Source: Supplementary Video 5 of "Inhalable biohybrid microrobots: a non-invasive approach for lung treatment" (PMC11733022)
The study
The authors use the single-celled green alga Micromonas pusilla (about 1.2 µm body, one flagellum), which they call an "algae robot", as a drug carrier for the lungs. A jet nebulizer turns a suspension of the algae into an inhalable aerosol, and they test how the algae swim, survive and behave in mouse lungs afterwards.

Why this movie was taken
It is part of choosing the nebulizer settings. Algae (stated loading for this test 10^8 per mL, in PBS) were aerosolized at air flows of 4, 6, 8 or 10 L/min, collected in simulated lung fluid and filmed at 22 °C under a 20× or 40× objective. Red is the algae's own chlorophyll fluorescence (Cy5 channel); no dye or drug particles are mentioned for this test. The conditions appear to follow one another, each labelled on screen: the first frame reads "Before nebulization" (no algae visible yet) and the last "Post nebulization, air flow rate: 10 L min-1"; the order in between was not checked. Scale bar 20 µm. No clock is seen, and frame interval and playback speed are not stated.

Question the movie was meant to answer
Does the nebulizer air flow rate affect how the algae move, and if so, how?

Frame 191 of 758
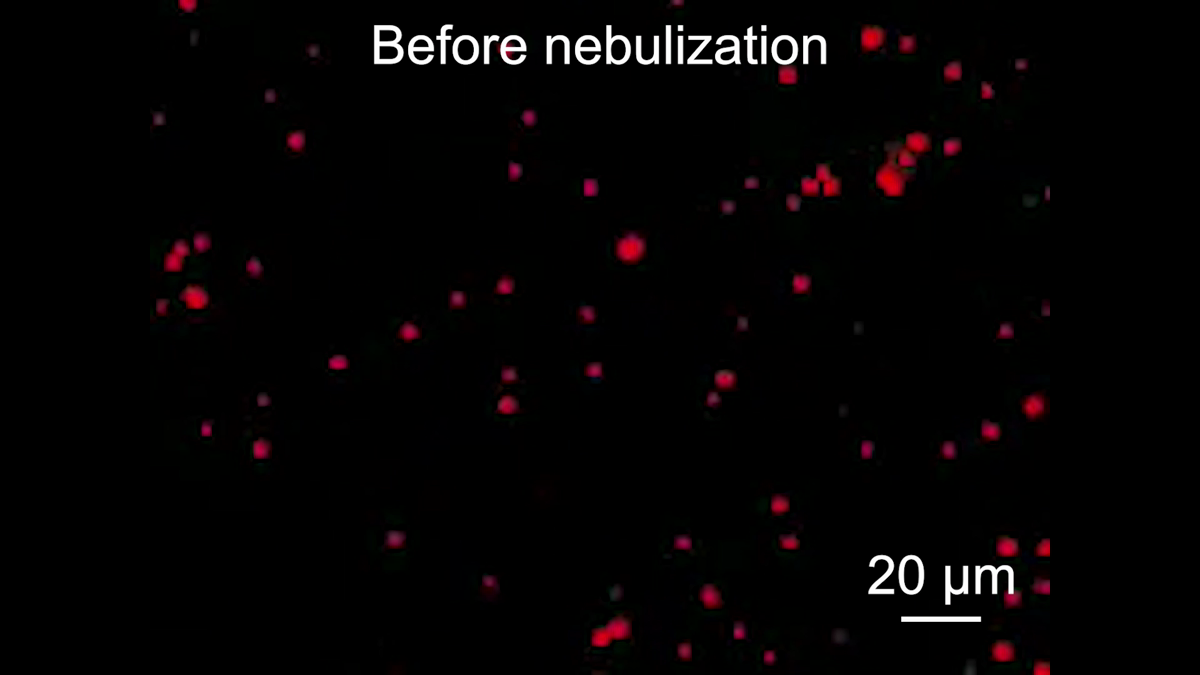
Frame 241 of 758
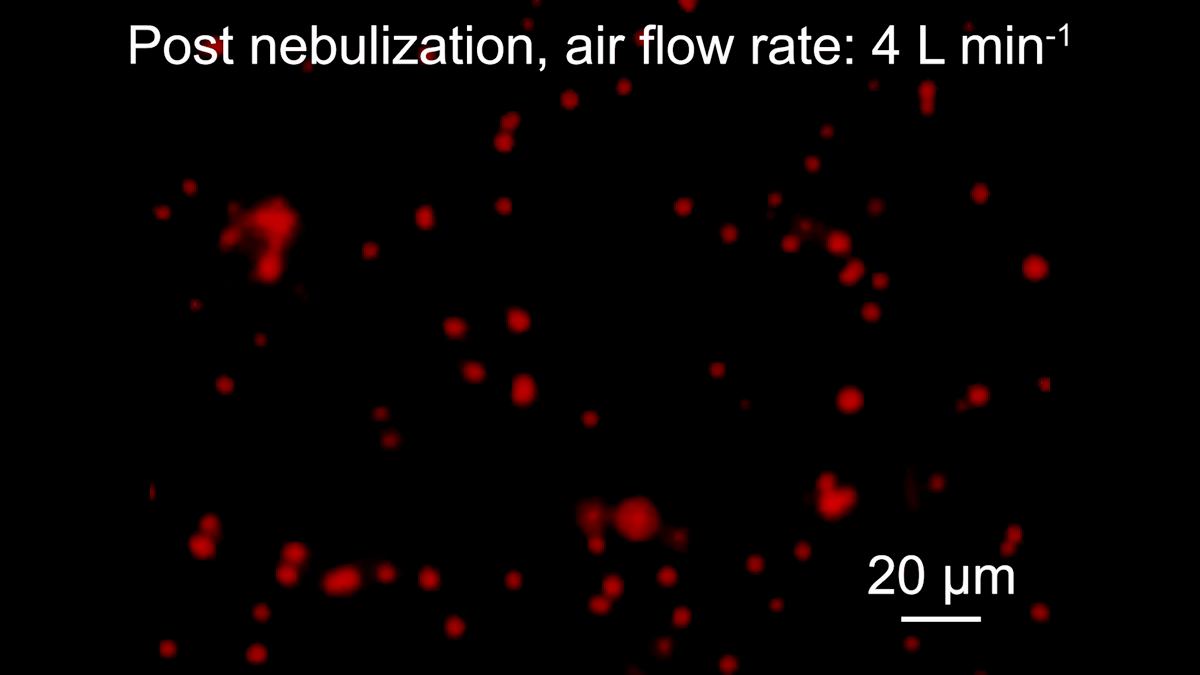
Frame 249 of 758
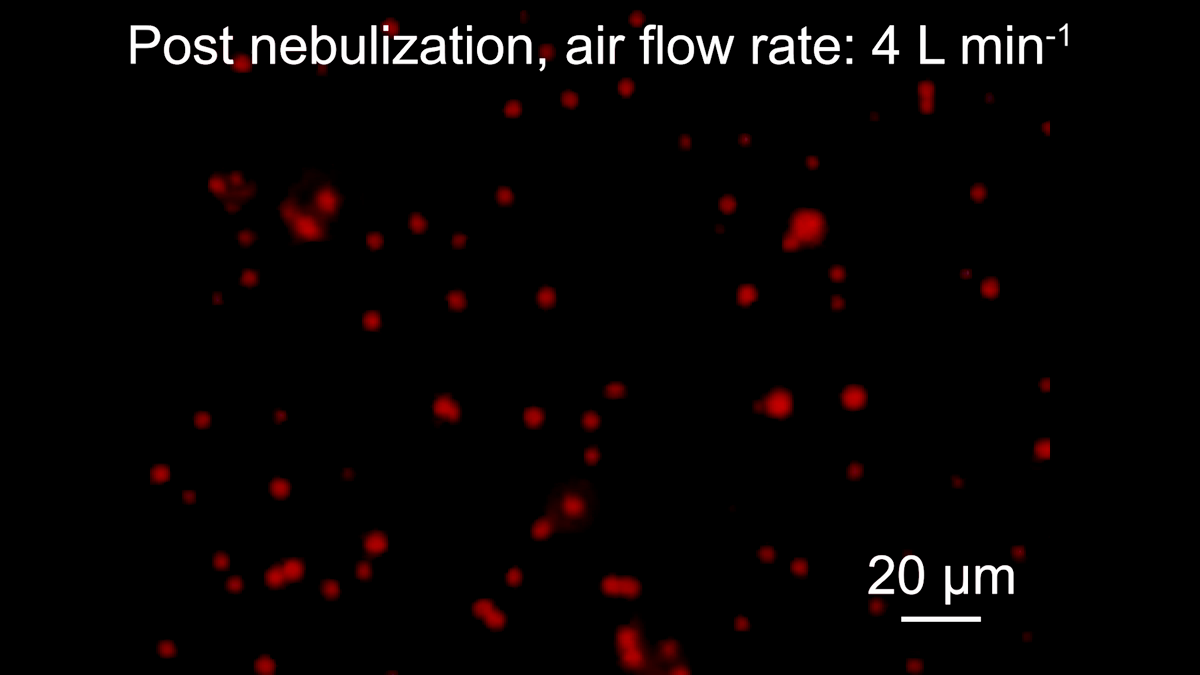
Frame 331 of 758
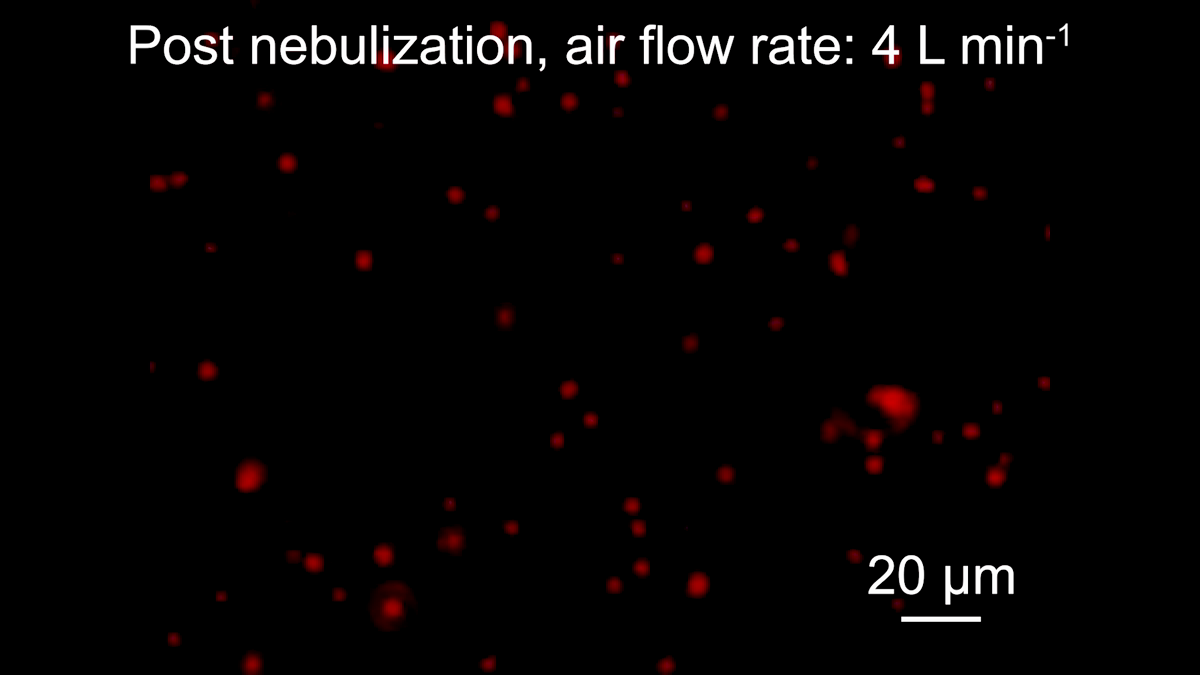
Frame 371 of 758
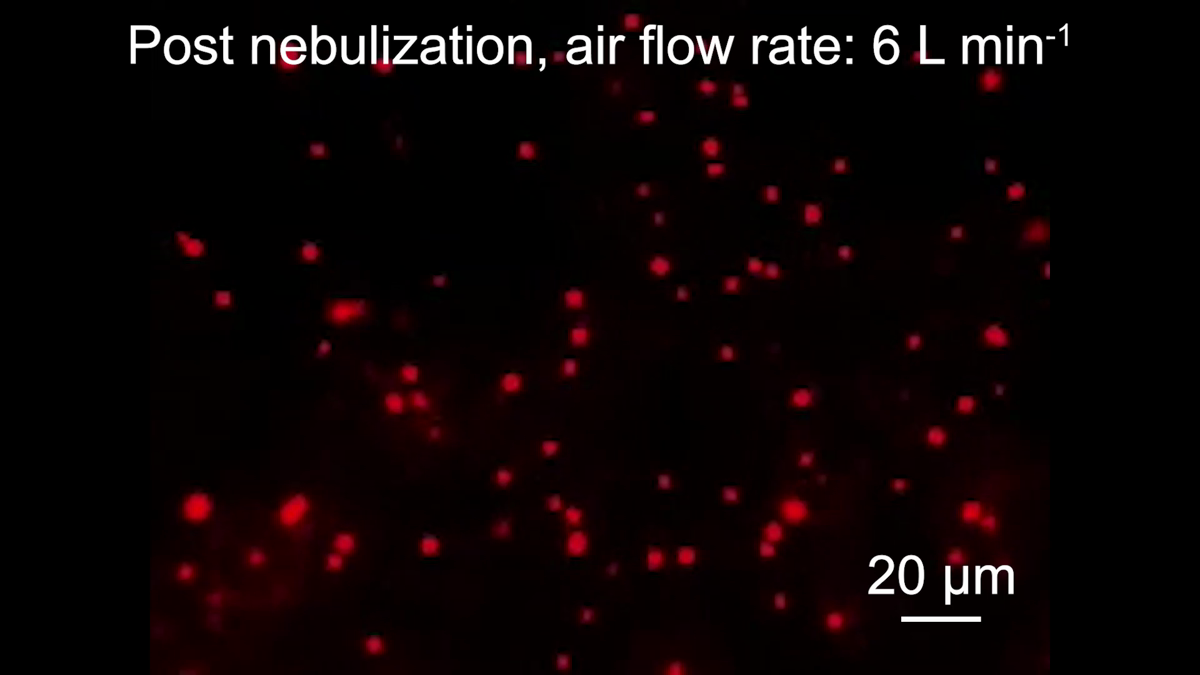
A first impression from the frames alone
Swimmers curve clockwise before and after every air flow, whether on tight loops or broad arcs. Seen: nearly all cells that bend turn clockwise in this view, on loops of about 4 µm radius (baseline, 4 and 6 L/min) and on arcs of about 10 to 35 µm (8 and 10 L/min). Neighbours start on different headings and fixed cells stay put, so no single swirl explains it. Known: counter-rotation of propeller and body near a surface bends paths one way. Inference: the steering asymmetry survives shear that may alter curvature, so turning sense and turning radius may be set by different things. If the sense held far from glass, it would point to built-in flagellar chirality instead of a wall effect.

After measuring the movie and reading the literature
Tiny alga circles almost only clockwise
In this paper's movies of the one-flagellum alga Micromonas pusilla, 483 of 484 counted tracks that turned through at least half a circle went clockwise on screen; a nearby wall acting on a handed swimmer is the likely but untested cause.

What caused the pattern could not be tested: the paper gives no focal height, chamber depth or image orientation, and flagella are invisible. What can be counted is clear. 

Micromonas pusilla is a tiny alga driven by one flagellum. In this movie, all 108 tracks that turned at least half a circle went clockwise on screen, in all five clips; at 45° or more, 163 of 168 did. At least 59 different cells were looping, counted within single frames. Mirroring two of the clips reversed the count; static cells stayed put and the field did not rotate. The exceptions are weak: five shallow turners, and one track of significant anticlockwise mean turn against 118 clockwise. Nearly straight swimmers in the first three clips show little bias. 

The bias recurs in the paper's other testable movies: 375 of 376 in eight further clips, covering three media without nebulization, three loadings, and drug-carrying cells at 37 °C. Two reused-looking clips were excluded. All come from one laboratory and probably similar viewing geometry, so this is not yet a statement about the species in open water.

A handed swimmer by itself cannot give one sense to an observer, since viewing from behind reverses it. Something must mark up from down. A wall near the focal plane is the likeliest, as in bacteria beside glass. In support, cells swim straight and then begin clockwise loops (21 of 21) or leave them (16 of 16), with slowing on entry in 14 of 21, and one sharpens as it starts to loop. Against it, the expected slower swimming while turning appears in seven of thirteen clips, is absent in four, and is reversed at 8 and 10 L/min; apparent cell size is no clear depth guide. Gravity or light along the optical axis therefore remains possible, and a rotating propeller cannot be told from a lopsided beat. The reader's contrast of wall against built-in chirality is a false choice: chirality is needed either way.

The claim about radius is weaker. Loops are on average wider at 8 and 10 L/min, but tight loops and broad arcs occur on both sides, and never-nebulized clips differ as much. With one clip per flow, shear is not shown to alter curvature.

The paper's text and the figures on this experiment (Figs 1, 2; Supplementary Figs 4, 11, 13, 31) give speed, motile share and viability, never turning sense, and sample paths without loops. I found no report for Micromonas in open papers. This is a robust, unremarked case of a known kind.

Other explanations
1. Planar lopsided beat pinned by a wall, as in sea-urchin sperm, in place of propeller/body counter-rotation: a sub-type of the wall reading (included in the 65%), not separable here.
2. Gravity or light along the optical axis supplies the direction: about 20%. Brightfield and Cy5 clips agree, which argues only against something special to fluorescence excitation. The null or reversed speed tests leave this open.
3. Pivoting on a flagellar tether: may explain some 2.5-3 µm loops, not 10-20 µm circles with drifting centres or cells that swim in and out of loops. About 10% as cause of most tight loops.
4. Fluid swirl, stage motion, aliasing, tracking bias: rejected. A display flip would change the name of the sense, not its uniformity.
5. Air flow sets the radius: not supported. Never-nebulized Video 1 clips alone have medians of about 9, 6.3 and 3.7 µm after correcting its 100-px bar; one clip per flow.

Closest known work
Nearest: PMC4438609 (opened passages): E. coli circles CW near a no-slip wall, CCW near a slip surface, from counter-rotation of body and bundle. Same: one-way circling of a chiral swimmer. Differs: bacterium, simulated, surface known.
PMC5155295 (opened passages): P. aeruginosa near glass and cells; curvature inversely related to speed, CW and CCW sections. Same: slow-curved and fast-straight classes, though this relation fails in 6 of 13 clips here. Differs: bacterium, both senses.
PMC8249298 (opened passages): sea-urchin sperm circle with planar asymmetric beats; human sperm roll one way at both surfaces. Same: handed eukaryotic flagellum. Differs: long flagellum.
PMC9502204 (opening only): conserved CW path chirality of mouse sperm.
Left as new: only the count of one turning sense in M. pusilla. Ten searches found none, but cover open papers only. Omoto and Witman 1981 (rotating central pair in this alga) is recalled, not opened.

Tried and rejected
Air flow changes radius: pooled baseline+4+6 v 8+10 differs (rank-sum p=0.00025) but rests on one clip per flow and is matched by spread among never-nebulized clips. Slower turning as a universal wall signature: held in 7, null in 4, reversed in 2 of 13 clips. Blob size as depth gauge: inconclusive. First switcher test in Video 5: p=0.17, n=11. A larger parameter sweep returned nothing; the smaller one in a check covered only two clips.

